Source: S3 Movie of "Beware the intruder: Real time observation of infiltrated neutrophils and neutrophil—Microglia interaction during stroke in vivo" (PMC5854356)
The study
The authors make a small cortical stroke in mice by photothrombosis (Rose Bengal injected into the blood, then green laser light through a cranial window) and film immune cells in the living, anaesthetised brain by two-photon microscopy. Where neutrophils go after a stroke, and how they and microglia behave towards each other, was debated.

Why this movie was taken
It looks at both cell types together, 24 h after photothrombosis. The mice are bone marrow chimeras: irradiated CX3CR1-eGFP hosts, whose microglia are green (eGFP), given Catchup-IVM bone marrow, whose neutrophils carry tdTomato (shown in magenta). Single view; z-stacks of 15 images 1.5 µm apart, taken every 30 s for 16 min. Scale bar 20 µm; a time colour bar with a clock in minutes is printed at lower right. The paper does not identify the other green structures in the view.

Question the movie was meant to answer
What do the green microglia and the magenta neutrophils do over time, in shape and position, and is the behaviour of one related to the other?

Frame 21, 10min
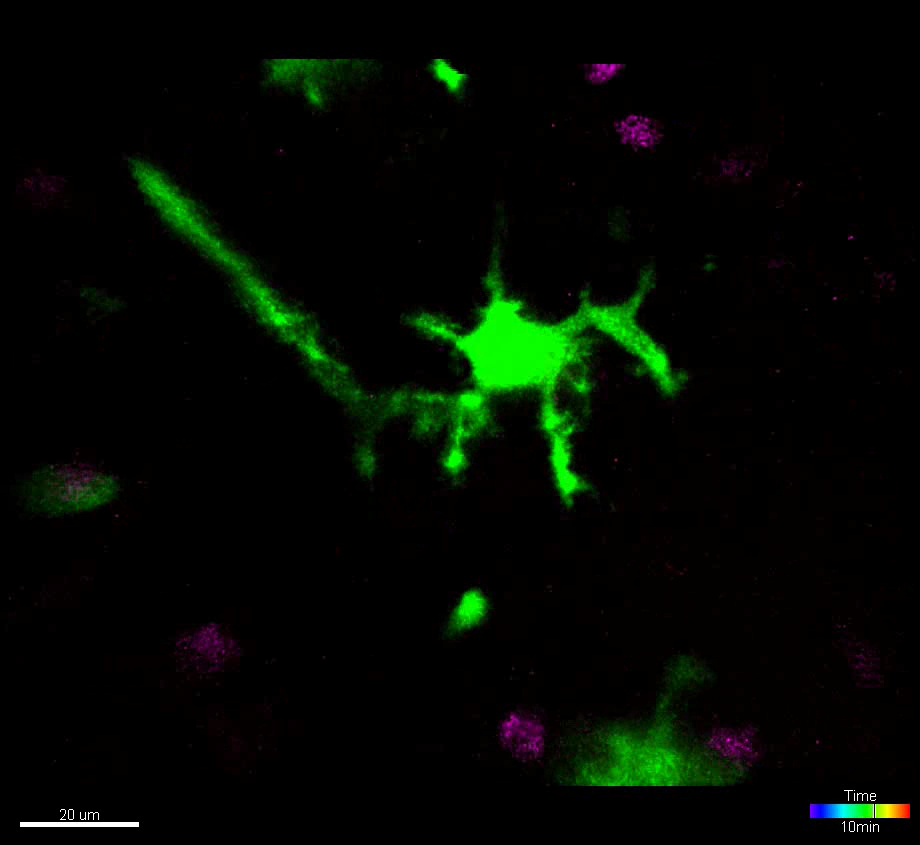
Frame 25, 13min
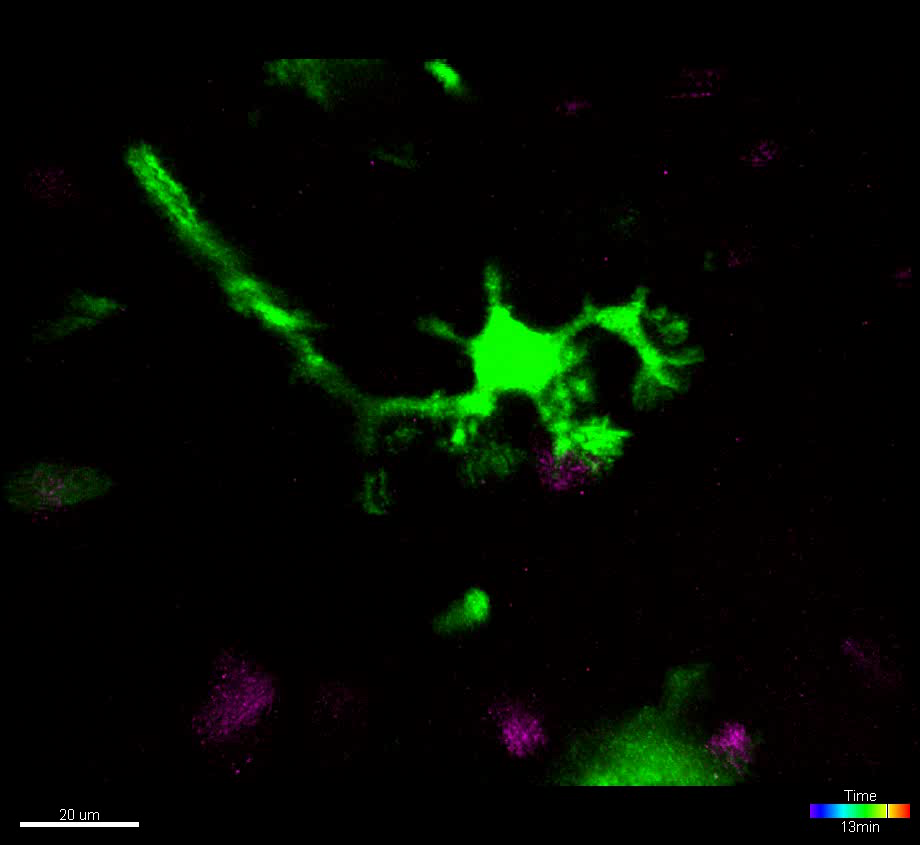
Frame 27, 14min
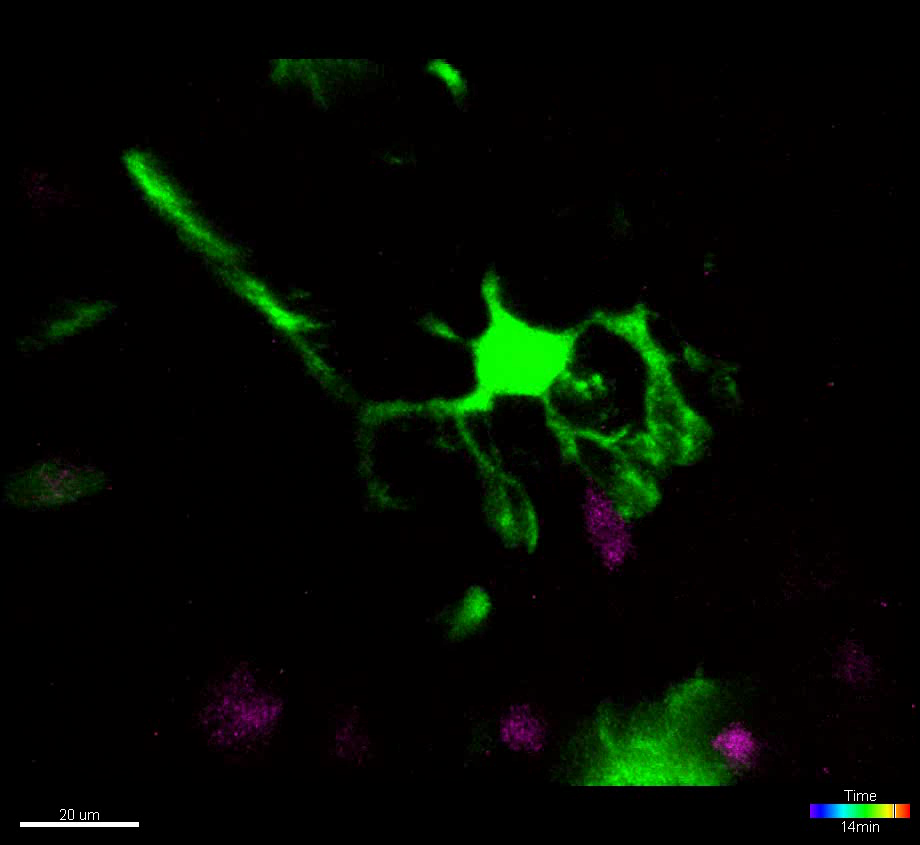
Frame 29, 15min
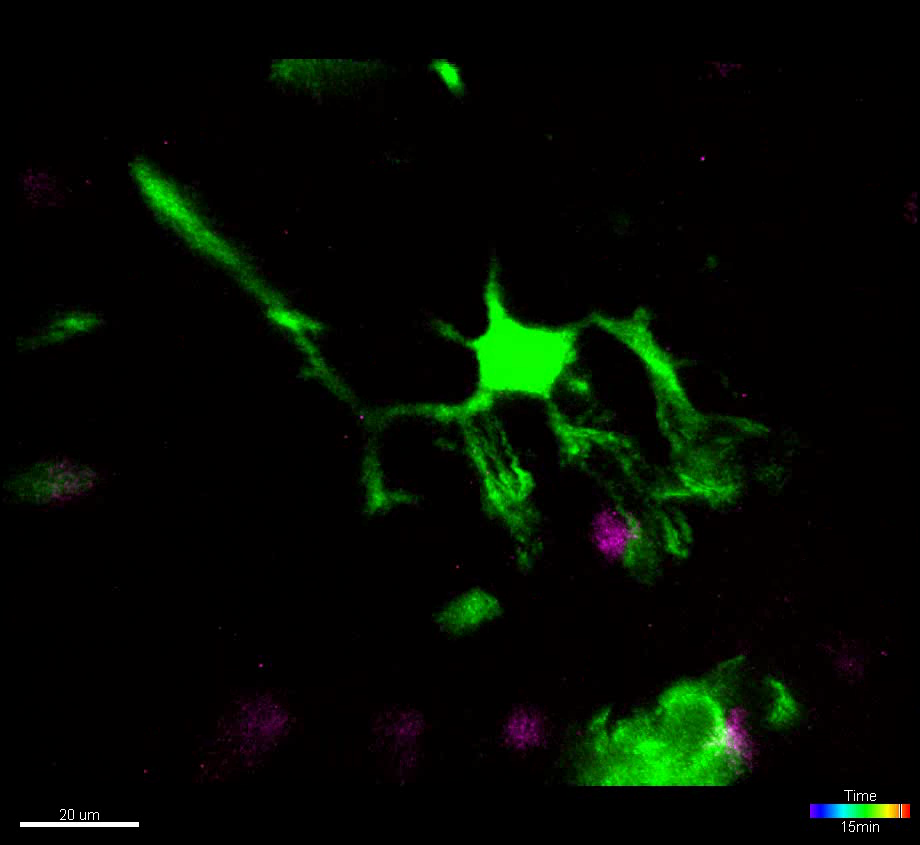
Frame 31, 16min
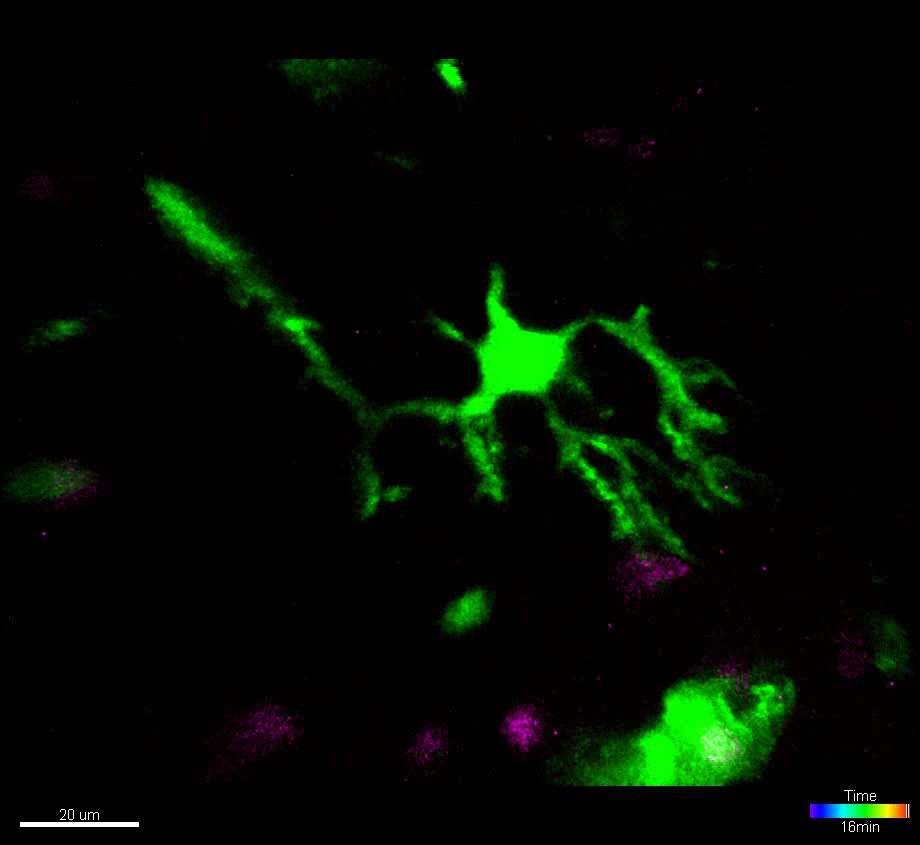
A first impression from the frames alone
Late movements of several cells point broadly toward the lower eGFP cell. Frames: in the last 3-4 min the central microglia's branch and thick process extend down and toward that cell, and the pocket neutrophil crawls the same way. Along the lower edge, one neutrophil creeps slowly in that direction from about frame 9, and a fainter one approaches from frame 26 until they form a row with the stationary neutrophil. The lower cell itself brightens and spreads from frames 28-31. Knowledge: neutrophils can swarm by relaying LTB4 and chemokines, and microglial processes follow ATP. Inference: one focal cue near the lower cell could draw both cell types, so that they look related without one following the other. This differs from pursuit and gives a testable direction. Not every cell conforms: the neutrophil left of the lower cell stays put and one to its right shows little directed movement.

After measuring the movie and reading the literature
Three neighbouring microglia reach into one gap
In the last minutes of a stroke movie, three neighbouring brain immune cells (of nine measured), including the one first taken for the target, extended branches into the same gap, which suggests a brief local signal, although no signal was measured and it happened once in one animal.

The test that would settle the cause, a reporter of ATP or cell death, cannot be run here, nor can raw 3D stacks or a second animal be examined. What follows is one event in one recording.

The first reader saw late movements toward the lower green cell and proposed a shared cue there. The movements are partly confirmed: 3 of 8 tracked neutrophils approach that cell by more than 4 um in frames 25-31 and 5 hardly move. Drift and a brightness change do not explain this.

The wider S1 Movie proved to be the same recording, although its legend describes dextran-filled capillaries. It changes the picture. The lower cell is no passive target: it sends a protrusion up and right, and much of its brightening in S3 is that protrusion entering a cropped view. A sister cell outside S3 fans left in the same minutes. The gain directions of these three cells, out of nine boxed, meet within 7.7 degrees in the gap between them. All five time windows ending at frames 27-31 agree within 7-15 degrees, whereas the 14 earlier windows are 45-103 degrees apart; no other of 11 neighbouring triplets does better than 29.

Several results weaken this. At a high threshold the fit falls to 27 degrees. The free space around the central and lower cells already faces the gap, so only the sister, which grows against its free space, is strong directional evidence. Two distant cells also gain area late, so a wider burst of activity is a serious rival. Late neutrophil directions are inward but favour the lower cell slightly over the gap, with three or four near cells. Two faint neutrophils lay near the meeting point long before onset, so a change in one of them could be the source. An earlier fan-like extension, frames 4-8, did not stand out from a control window, and I withdraw it as a repeat.

What is seen is a timed, three-cell convergence. A local attractant is inferred, at about even odds; its identity and any effect on neutrophils are untested.

The paper reports one microglia reacting to a passing neutrophil and boxes three protrusions in Fig 2B. Neither the other cells nor a shared point appears in Figs 1-3 or S1 Fig. Neighbouring microglia spreading toward an imposed laser injury is known (PMC4424843). What is left is an apparently spontaneous instance after stroke, and a reason to read this pursuit example with care.

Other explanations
1) Wider burst of activity (laser stress, spreading depolarisation), each cell extending where it can: 5 of 9 boxes peak late at 1.6-2.8 times their earlier maximum (C 2.8, L 2.6, TM 2.4, T 1.7, R 1.6), which favours it; 4 of 9 do not (U 1.1, V 0.8, M 0.7, LR 0.2), and R grows against its free space. 0.2.
2) Neutrophils in the gap are the attractant: two faint ones lie close to the meeting point, about (445,585) in frames 10-31 and (475,522) to frame 28. They were there well before onset, so a change in them (death, degranulation) is needed; not tested. 0.15.
3) The paper's reading, central microglia reacting to the passing neutrophil: fits that pair, and Fig 2B shows it; does not explain L and R turning to the gap in the same minutes. May contribute. 0.1 as the whole account.
4) First reader's focus at the lower cell: gain directions of C and R miss it by 28 and 24 deg against 7 and 5 for the gap, and that cell extends outward. 0.03.
5) Drift, focus or display change: no brightness jump at frame 25 and stationary body in place; a z shift of a few um cannot be fully excluded from projections. 0.02.

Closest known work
Nearest opened: PMC4424843 (passages): after focal laser injury in mouse cortex, processes of the nearest ('1st perimeter') microglia always spread toward the injury. Same: neighbours extend to one point. Differs: the injury is imposed; here none is seen, the brain is 24 h after stroke, and neutrophils are present. What is left as new is one apparently spontaneous instance.
PMC5854356 (source, opened): same recording; one microglia and one neutrophil, no shared point.
PMC6513908 (passages): microglial processes contact and engulf leukocytes at the infarct edge in confocal images; no shared-focus dynamics in the passages read.
Not opened: PMC7372224 (neutrophil swarming, abstract); PMC7753044 (neutrophils and microglia after LPS, abstract); PMC8648768 (listing citing Uderhardt 2019 on macrophage cloaking).

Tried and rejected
WITHDRAWN: a second convergence at frames 4-8. Cells M, R and LR fan out, but their fit (16.1 deg, 7.8% of random triplets) is hardly better than a control window for C, L, R (21.7 deg, 8.6%). So recurrence is not shown.
Lower cell as target: rejected. Shared focus for C, L, R, M and T: 98.6 deg, 0.55 of random. T and V converging: 49 deg, 0.66 of random. Field-wide neutrophil directions (19 moving): late mean cos 0.39 (lower cell) and 0.36 (gap), rotation p 0.008 and 0.015, against 0.06 and -0.03 (29 moving) in frames 9-20; mean approach beats all but 0.00 and 0.04 of random targets. Near cells are 4 and 3 (cos 0.94 and 0.86), so the neutrophils slightly favour the lower cell over the gap, against my reading. Far-side near neutrophils: 1-2, untestable. Checks were failed scripts.

